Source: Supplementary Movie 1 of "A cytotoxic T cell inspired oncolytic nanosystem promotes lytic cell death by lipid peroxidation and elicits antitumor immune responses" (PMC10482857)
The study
The authors make "TIOs", porous microspheres about 10 µm across. They are macrophages loaded with light-responsive nanoparticles, then frozen in liquid nitrogen so that they are no longer metabolically active but keep surface antigens for binding tumour cells. Under 980 nm near-infrared (NIR) light the particles are designed to produce reactive oxygen species and release RSL3, a GPX4 inhibitor, so as to oxidise lipids in the bound cell's membrane. The authors test what this does to tumour cells in culture and in mice.

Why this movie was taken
It is the NIR-treated condition for 4T1 mouse tumour cells with TIOs bound; a matching movie shows TIO-bound 4T1 cells in the dark, and other pairs use CT26 and EMT6 cells. It is a single greyscale panel that looks like transmitted light, with no fluorescent marker visible. No label tells TIOs from tumour cells. There are 151 frames; no clock is visible, and the frame interval and the exact light dose for this movie are not stated. A scale bar is drawn at lower right, but its value is not readable here.

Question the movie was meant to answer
Does the appearance of TIO-bound 4T1 cells change under NIR light, and if so, how?

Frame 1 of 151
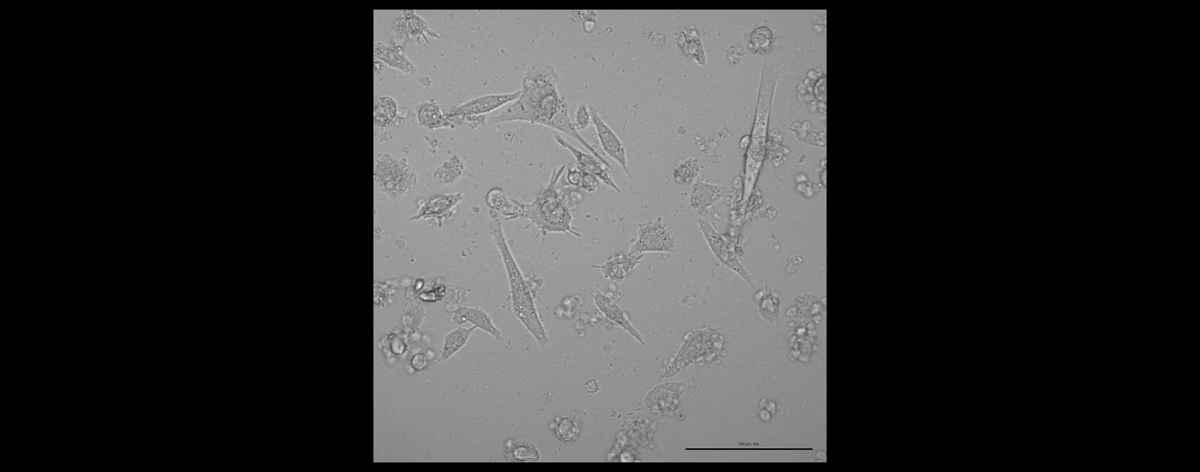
Adherent 4T1 mammary tumour cells keep their shape by coupling actin to substrate adhesions, and stay sealed because their membrane lipids are kept intact. In cells generally, GPX4 uses glutathione to reduce lipid hydroperoxides before they propagate. The TIOs are designed to attack that defence twice under NIR: reactive oxygen species start lipid oxidation, while released RSL3 blocks the repair. If repair loses, membranes should leak, ions and water enter, and cells swell or bleb. That is the prediction being tested.

At the outset the population is mixed. Several tumour cells are spread and polarised, with long spindle bodies, smooth edges and tapered ends, so their cytoskeleton and adhesions are still holding tension. Others are compact and granular, fringed with stiff spikes that are probably retraction fibres or filopodia, and some are round or surrounded by clustered vesicle-like bodies. Some cells may therefore already be stressed or dying, or this may reflect earlier handling, TIO binding or light already delivered; one frame cannot separate these.

Small round bodies pressed against the tumour cells could be bound TIOs, but without a label they could equally be blebs, debris or rounded cells. The smooth spindle cells offer the clearest baseline for later change.

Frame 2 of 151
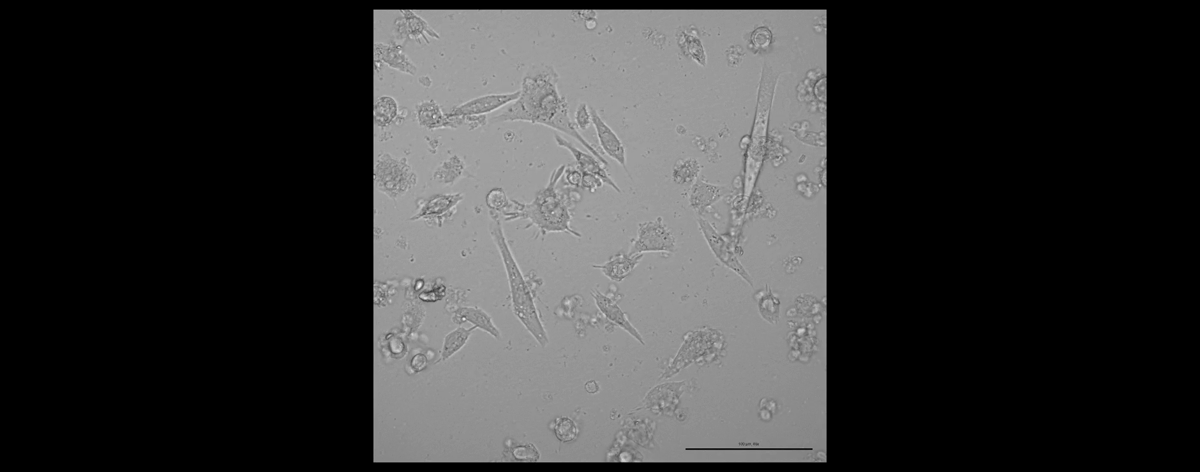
The spread 4T1 cells are still holding their shape. The long spindle cells keep their smooth borders, tapered ends and footprint, and the neighbouring pair stays joined by its thin bridge, so their adhesions and actin tension have not visibly failed. None of these cells swells, rounds up or sheds a new large bleb over this interval. Granules inside the long spindle cell look slightly rearranged, which could be organelle transport but could also be a small focus difference.

This does not show that the membranes are undamaged. In other ferroptosis studies, lipid peroxides build up before cells visibly swell, because repair has to be outpaced and pores have to open first. Transmitted light cannot detect that earlier chemistry. The granular, vesicle-fringed cells also look much as before, so their condition predates this interval and should not be counted as a response seen here.

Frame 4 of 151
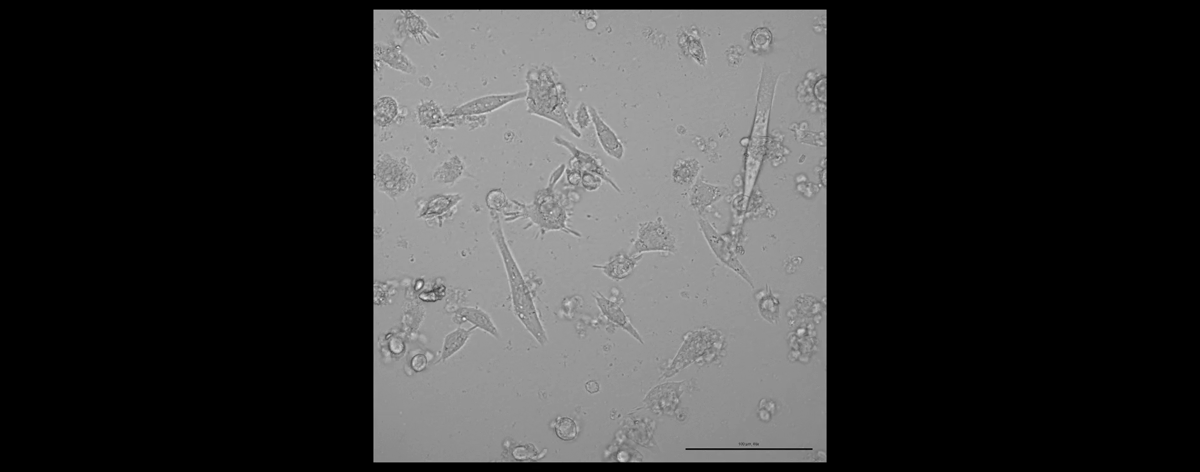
The large spread 4T1 cell is letting go of the substrate and pulling its edges in. Its broad flank withdraws and its long tail shortens to about half, slightly at first and then much faster, while the body becomes compact and lumpy. Actomyosin is probably still contracting as adhesions release, so the membrane gathers into folds or small blebs. The neighbouring spindle cell stays joined to it and its tip is drawn along, so that contact outlasts the substrate grip.

The spindle cell beside the large cell's tail also loses its thin trailing tip and ends bluntly, and a small spindle cell farther away draws in its tail. The longest spindle cells barely change, so the response is uneven.

This could be early injury, with calcium entry through leaky membranes driving contraction, but migrating cells also retract their tails. No cell clearly balloons, so the swelling predicted for ferroptosis is not yet seen.

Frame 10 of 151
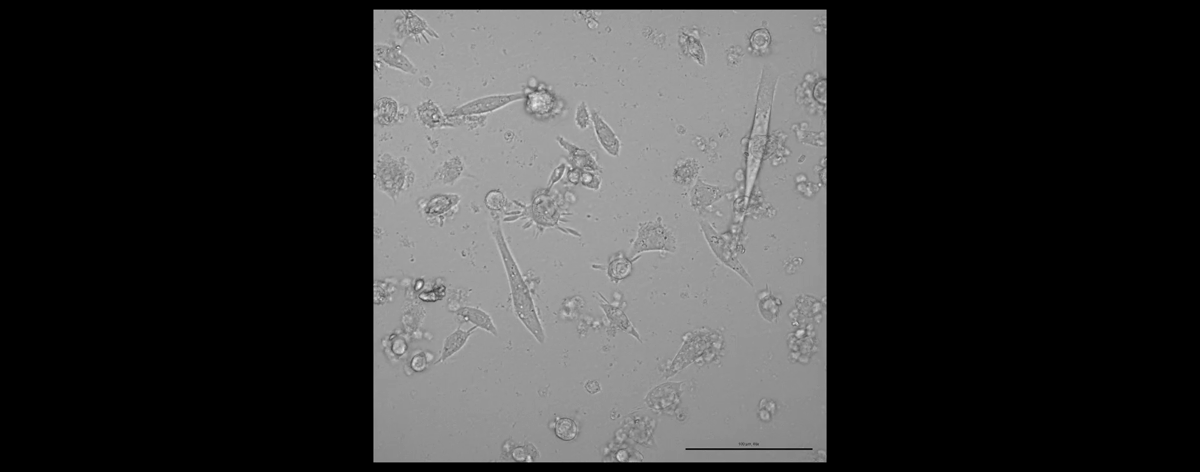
The large 4T1 cell has lost its grip on the substrate and collapsed into a ball, so cortical tension now sets its shape. Its last tail releases abruptly: the body jerks away from the old tail anchor and visibly separates from the neighbouring spindle's tip, then settles back against it as a compact, refractile sphere. This weakens my earlier claim that the contact outlasted the substrate grip, though a thin unseen tether may have pulled it back. Small blebs remain at its edge, probably where membrane parts from a contracting cortex. Its strong contrast argues against emptied cytoplasm, but cannot exclude small leaks.

Retraction is spreading to other cells. The spindle beside the paired round bodies suddenly loses its long tail late in the interval, while the spiky cells round up more gradually between fibres still fixed to the substrate. The longest spindles hold. Staggered injury could explain this, but nothing yet balloons, and detachment alone does not identify ferroptosis.

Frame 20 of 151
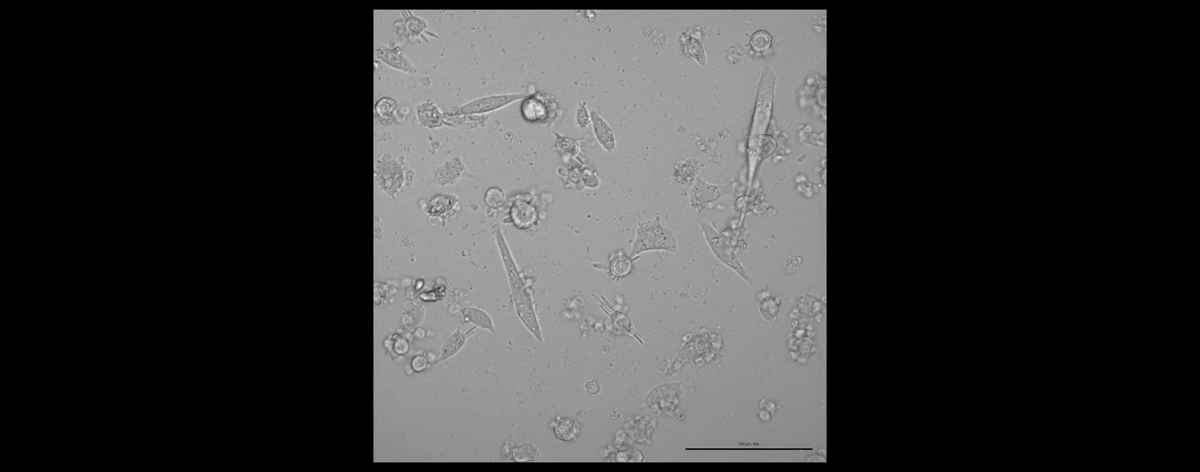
The spiky 4T1 cell loses its tug-of-war with the substrate, and elsewhere the first membrane appears to fail. The spiky cell's fibres and the arm reaching the paired round bodies hold through most of the interval, then let go within a few frames, first on the side facing those bodies. The cell recoils toward its round neighbour and ends as a blebbed ball with almost no fibres. A long hold followed by sudden recoil suggests stored actomyosin tension overcoming the last adhesions, each loss loading those that remain.

The large round cell at the right edge, already fringed with blebs, pushes out a thin-walled, almost empty bleb from about frame 14. It then loses its dark rim between frames 19 and 20 and becomes a blurred, lumpy body. Its neighbours stay sharp, so it probably swelled and leaked, though it could also have shifted in focus. That fits ferroptosis but does not identify it.

Other cells are only contracting. The spindle beside the paired bodies shrinks and parts from them, and a lower cell narrows between fixed fibres. The large detached cell becomes a tighter, brighter sphere, so it has probably not emptied. The long central spindle holds. A round body on the flank of the other long spindle is probably a neighbour drawing itself in.

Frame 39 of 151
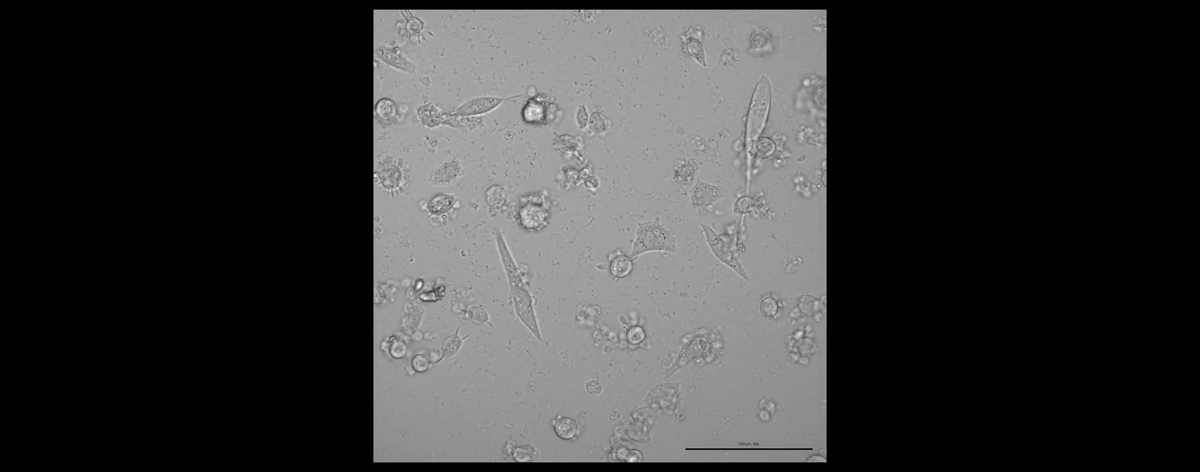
Membrane failure, first suggested at the right edge, now shows its full sequence in a second 4T1 cell. The round cell above the right-hand spindle stays crisp and refractile until frame 33. It blebs at 34, balloons at 35, and by 36 to 38 is a dull granular remnant inside a wide, very faint envelope that then fades. That is what a membrane would do as ions and water enter and the cytoplasm dilutes; nearby cells stay sharp, so general defocus is unlikely. In other cells given RSL3, rounding is followed by a single swelling bleb and then breakdown of the membrane [PMC8167089].

Other cells are still contracting. The oval cell beside its small partner shortens and rounds between about frames 29 and 34, growing grainy with small blebs, but it keeps a defined border, so it has probably not lysed. The cell between fixed fibres quickly rounds into a smooth sphere, and the spindle by the large detached cell draws back, leaving a thin tether. The right-hand spindle's upper end pulls in early to a tapered tip on fine fibres while its lower half thins to a strand. The body on its flank has not enlarged, so it was probably a neighbour rather than a bleb.

The central spindle still holds. Ballooning fits ferroptosis, but other lytic deaths also produce it.

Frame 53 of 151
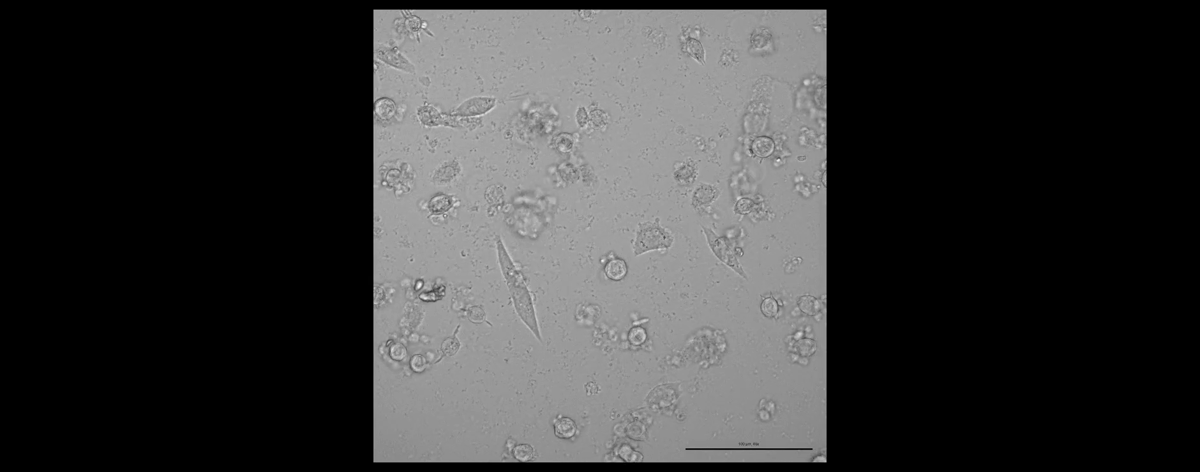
Membrane failure now strikes several 4T1 cells almost together. The large detached cell and the blebbed ball below it stay refractile until frame 45, then fade by 47 into wide, pale, lumpy remnants, as expected when water enters and protein leaves. Nearby cells stay crisp, though these balls may also have shifted in focus. A small round cell beside the lower ball had turned grainy inside a faint envelope a few frames earlier.

The right-hand spindle fails in the same burst. Its smooth body turns granular between frames 45 and 46 and its tail breaks into vesicle-like pieces. A thin-walled, nearly empty blister then lifts from its flank and grows to about the width of the cell body by 53, so water probably keeps entering while the membrane still encloses space. It never rounded up, but it had earlier pulled in both ends, so full rounding is not required before lysis; contraction may still be.

A spiky cell near the left edge loses its fringe and blebs heavily instead. The spindle beside the large cell loses its tether yet stays smooth, and the central spindle holds. Touching a dying neighbour is evidently not immediately lethal. Similar exposure could explain the burst, and unequal TIO loading or lipid repair the exceptions. Other lytic deaths remain possible.

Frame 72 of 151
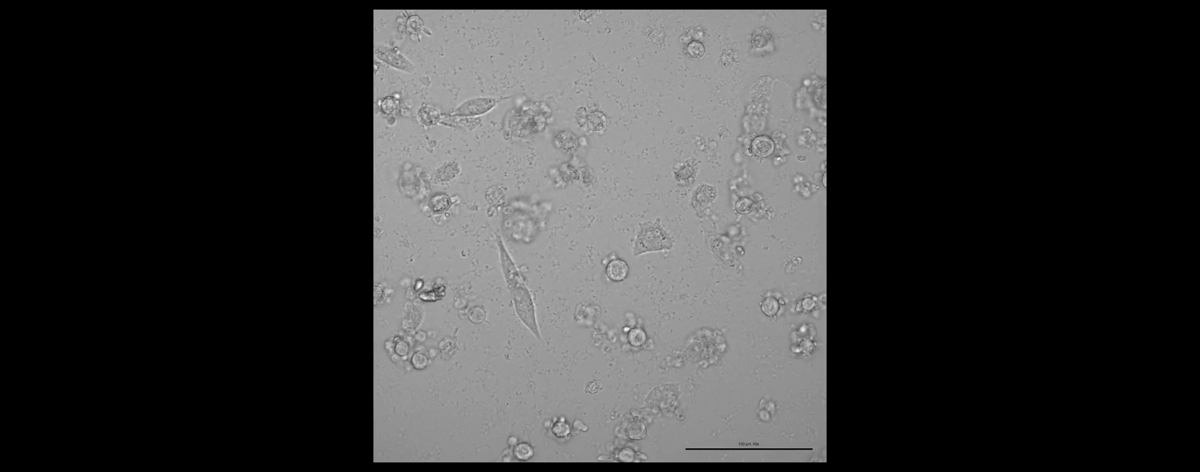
Loss of membrane integrity keeps spreading cell by cell, and the dying 4T1 cells take different routes. A spindle on the right, with vesicles on its flank, keeps its tapered outline for most of the interval, then collapses within a few frames into faint fragments without rounding up. The heavily blebbed cell near the left edge becomes a wide, pale remnant much earlier. A cell held between two fibres begins to fail only at the end: by frames 71 to 72 its border dims, its interior turns grainy and one fibre disappears while the other still holds.

Other cells shrink instead. Several smooth round cells become small, dense bodies with large blebs, consistent with cortical contraction driving cytoplasm into weak membrane patches. This could precede lysis, but it also resembles apoptosis, so one death programme should not be assumed for all.

The two large remnants stay pale and never regain refractility, which makes a transient focus shift less likely. The central spindle, the broad spread cell and the smooth spindle beside the upper remnant survive, so vulnerability remains uneven, probably through TIO dose or antioxidant capacity.

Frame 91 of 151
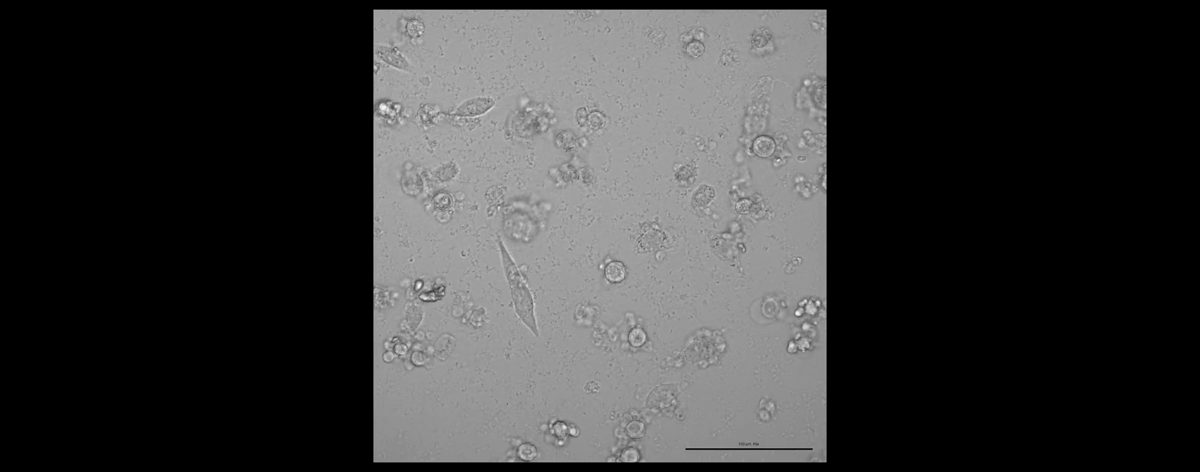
Membrane failure now reaches one of the last spread 4T1 cells. The broad cell keeps a straight, taut lower edge at first while small blebs already swell at its margin. Then, within about three frames, it loses the edge, very thin-walled bulges spread from its side, and it becomes a grainy patch still lying on its old footprint. Its cortex probably lost tension as the membrane leaked, so it lysed in place rather than rounding up.

The blebbed round cell toward the lower right shows ballooning in slow steps. It widens by about a fifth and dims around frames 80 to 86, and then a thin-walled bulge lifts from one side and by 91 stretches well beyond the cell. The core left inside is nearly as wide as the original cell, so it is probably nucleus plus cytoskeleton and not nucleus alone. Swelling before full paling is what water entry through a leaky but still closed membrane would produce.

Several cells near the field edges instead break into tight clusters of refractile blebs. The one at the left does so early and stays dense, so vigorous blebbing does not promptly lead to visible emptying; apoptosis-like death remains possible.

The smooth spindle beside the upper remnant retracts its thin tip yet keeps its outline. The central spindle still holds, perhaps through lower TIO dose or stronger lipid repair.

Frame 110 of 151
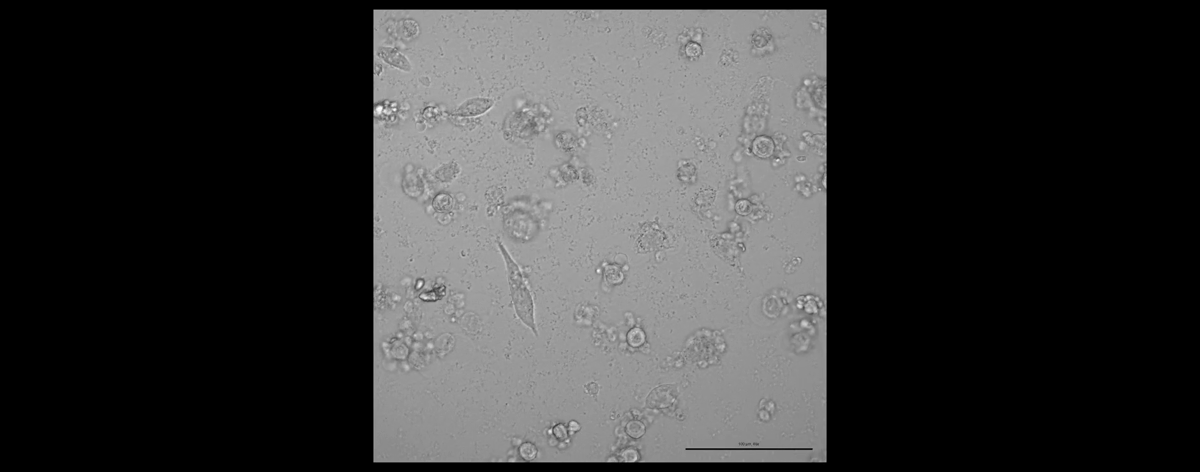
Vigorous blebbing now ends in membrane failure for some 4T1 cells. The lower of the two refractile bleb clusters near the right edge holds until about frame 97, then fades within a few frames into a pale remnant, while its upper neighbour and the cluster at the left edge stay dense. My earlier contrast between blebbing and emptying therefore looks like a difference in delay, at least for this cell; one that began apoptosis-like could still lyse secondarily.

The round cell with the small partner loses its crisp border around frames 97 to 101 and scatters into faint granules, and the oval cell to its right disperses soon after. The lower-left cluster pales only near the end. These staggered losses suggest each membrane reaches its own threshold.

The smooth round cell beyond the central spindle starts pushing out rounded blebs late, so its cortex is probably still contracting. The central spindle and the smooth upper spindle hold; their lipid repair may be keeping pace, or their TIO dose is low.

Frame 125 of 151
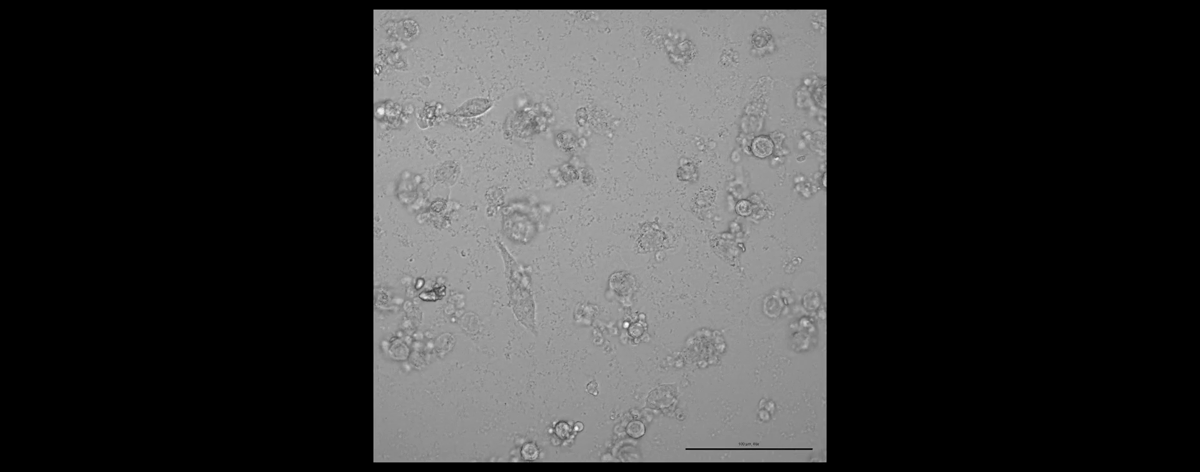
The central spindle, one of the last two smooth spread 4T1 cells, finally loses its membrane barrier. It keeps its smooth, taut outline until about frame 123, then within two frames turns pale and grainy, with a ragged edge, on its old footprint. Its repair or low TIO dose therefore bought delay, not escape. The spindle near the upper-left corner breaks into granules just before it, also without rounding up. In both, leakage probably outran contraction.

Round cells take the other route, blebbing before they open. The one beyond the central spindle, whose thin-walled blebs had just appeared, lets them expand into a faint sheet at frame 111 and is a dull granular remnant by 113. The bleb cluster near the right edge pales by about 115, following its lower neighbour, and a round cell near the upper edge breaks up between about 115 and 122. The cell beside the left-hand remnants shrinks and blebs by 117, pushes out a large thin-walled bleb by 120, then collapses. A lower round cell begins the same shrinkage and blebbing around frame 120 but stays refractile.

The smooth upper spindle still holds. Ferroptosis remains plausible, but morphology alone cannot exclude other lytic deaths.

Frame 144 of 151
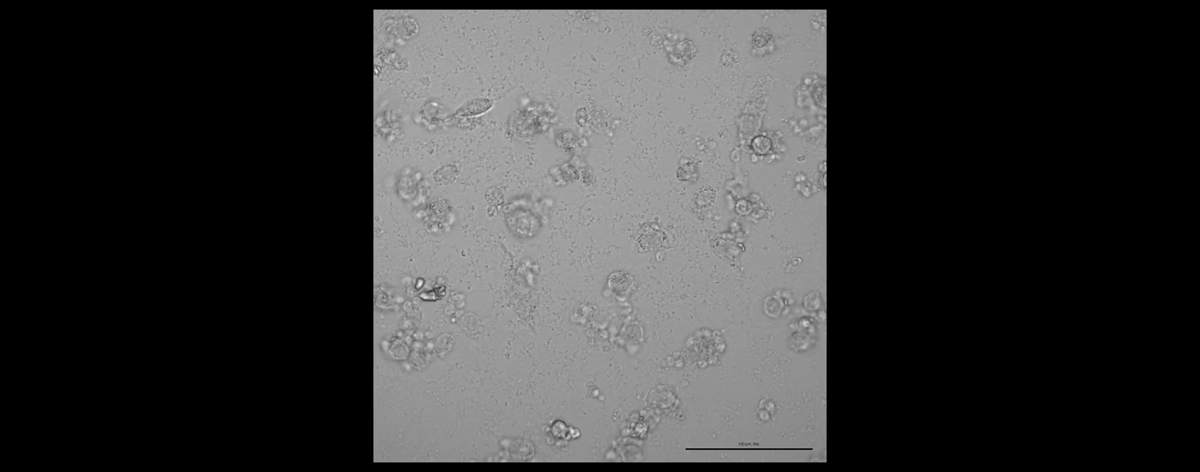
Blebbing 4T1 cells are now running out of time, as several more of those still refractile lose their membrane barrier. The round cell below and beyond the central spindle, blebbing since about frame 120, holds through 129, then opens by 131 into a wide, pale remnant, so contraction preceded lysis by roughly ten frames. The left-edge bleb cluster finally pales around frame 128, which further weakens my idea that such cells might follow a separate non-lytic route. The dense cell at the upper spindle's tail swells into a thin-walled, dilute body between about 133 and 141, as water entry would produce. A smooth round cell at the lower edge pales by 131 without obvious blebbing first. Two others only shrink and bleb: one near the lower edge by 135, and the large round cell beside the dead right-hand spindle from about 138. Both stay refractile.

The central spindle fades to granules on its old footprint by 128 to 131, probably as soluble protein escapes and its insoluble remains stay attached. The upper spindle still holds, even against its ballooned neighbour, so lysis next door does not promptly kill it.

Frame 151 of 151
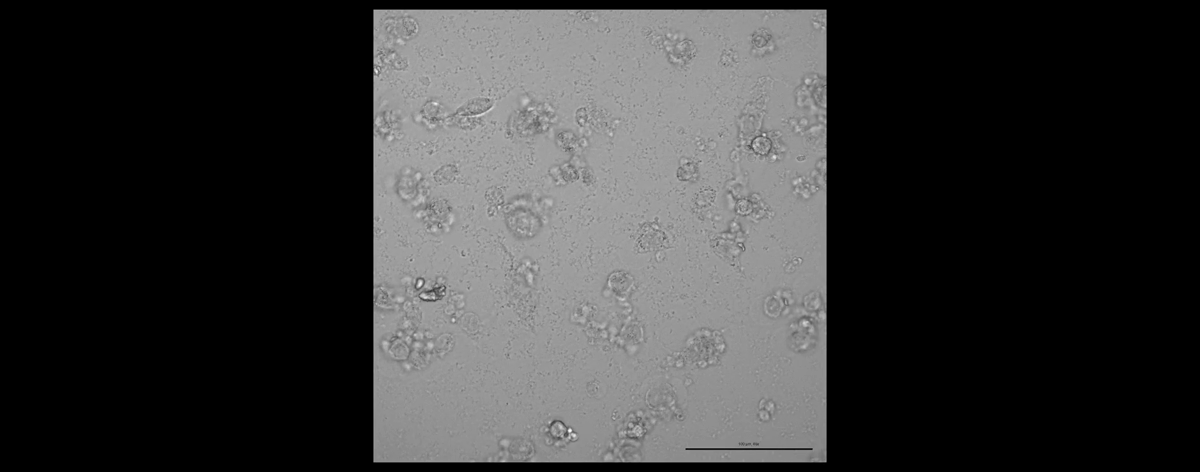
The last sealed compartments are still failing, even though most 4T1 cells are already emptied remnants. The small blebbed body below the central cluster loses its refractile blebs between frames 144 and 145, then becomes a dull core inside a faint, wider envelope. It probably held osmotic contents behind an intact membrane until then; it may be a small cell or cell fragment.

The pale round cell near the lower edge keeps a visible outline through 146, then a much wider, very thin envelope lifts around its granular core. Paling therefore did not end its swelling: probably ions and water still enter while trapped macromolecules draw more in. A refractile body at the right edge also fades by the end.

The upper spindle and three compact refractile cells, two near the lower edge and one beside the dead right-hand spindle, outlast the movie. Under NIR, TIO-bound cells widely retract, bleb and lyse, whereas in the matching dark movie they keep crisp borders and many become smoother. That ties the lysis to illumination of TIO-bound cells. It does not separate TIO action from light alone, and lipid-peroxidation or inhibitor tests are needed to call it ferroptosis.

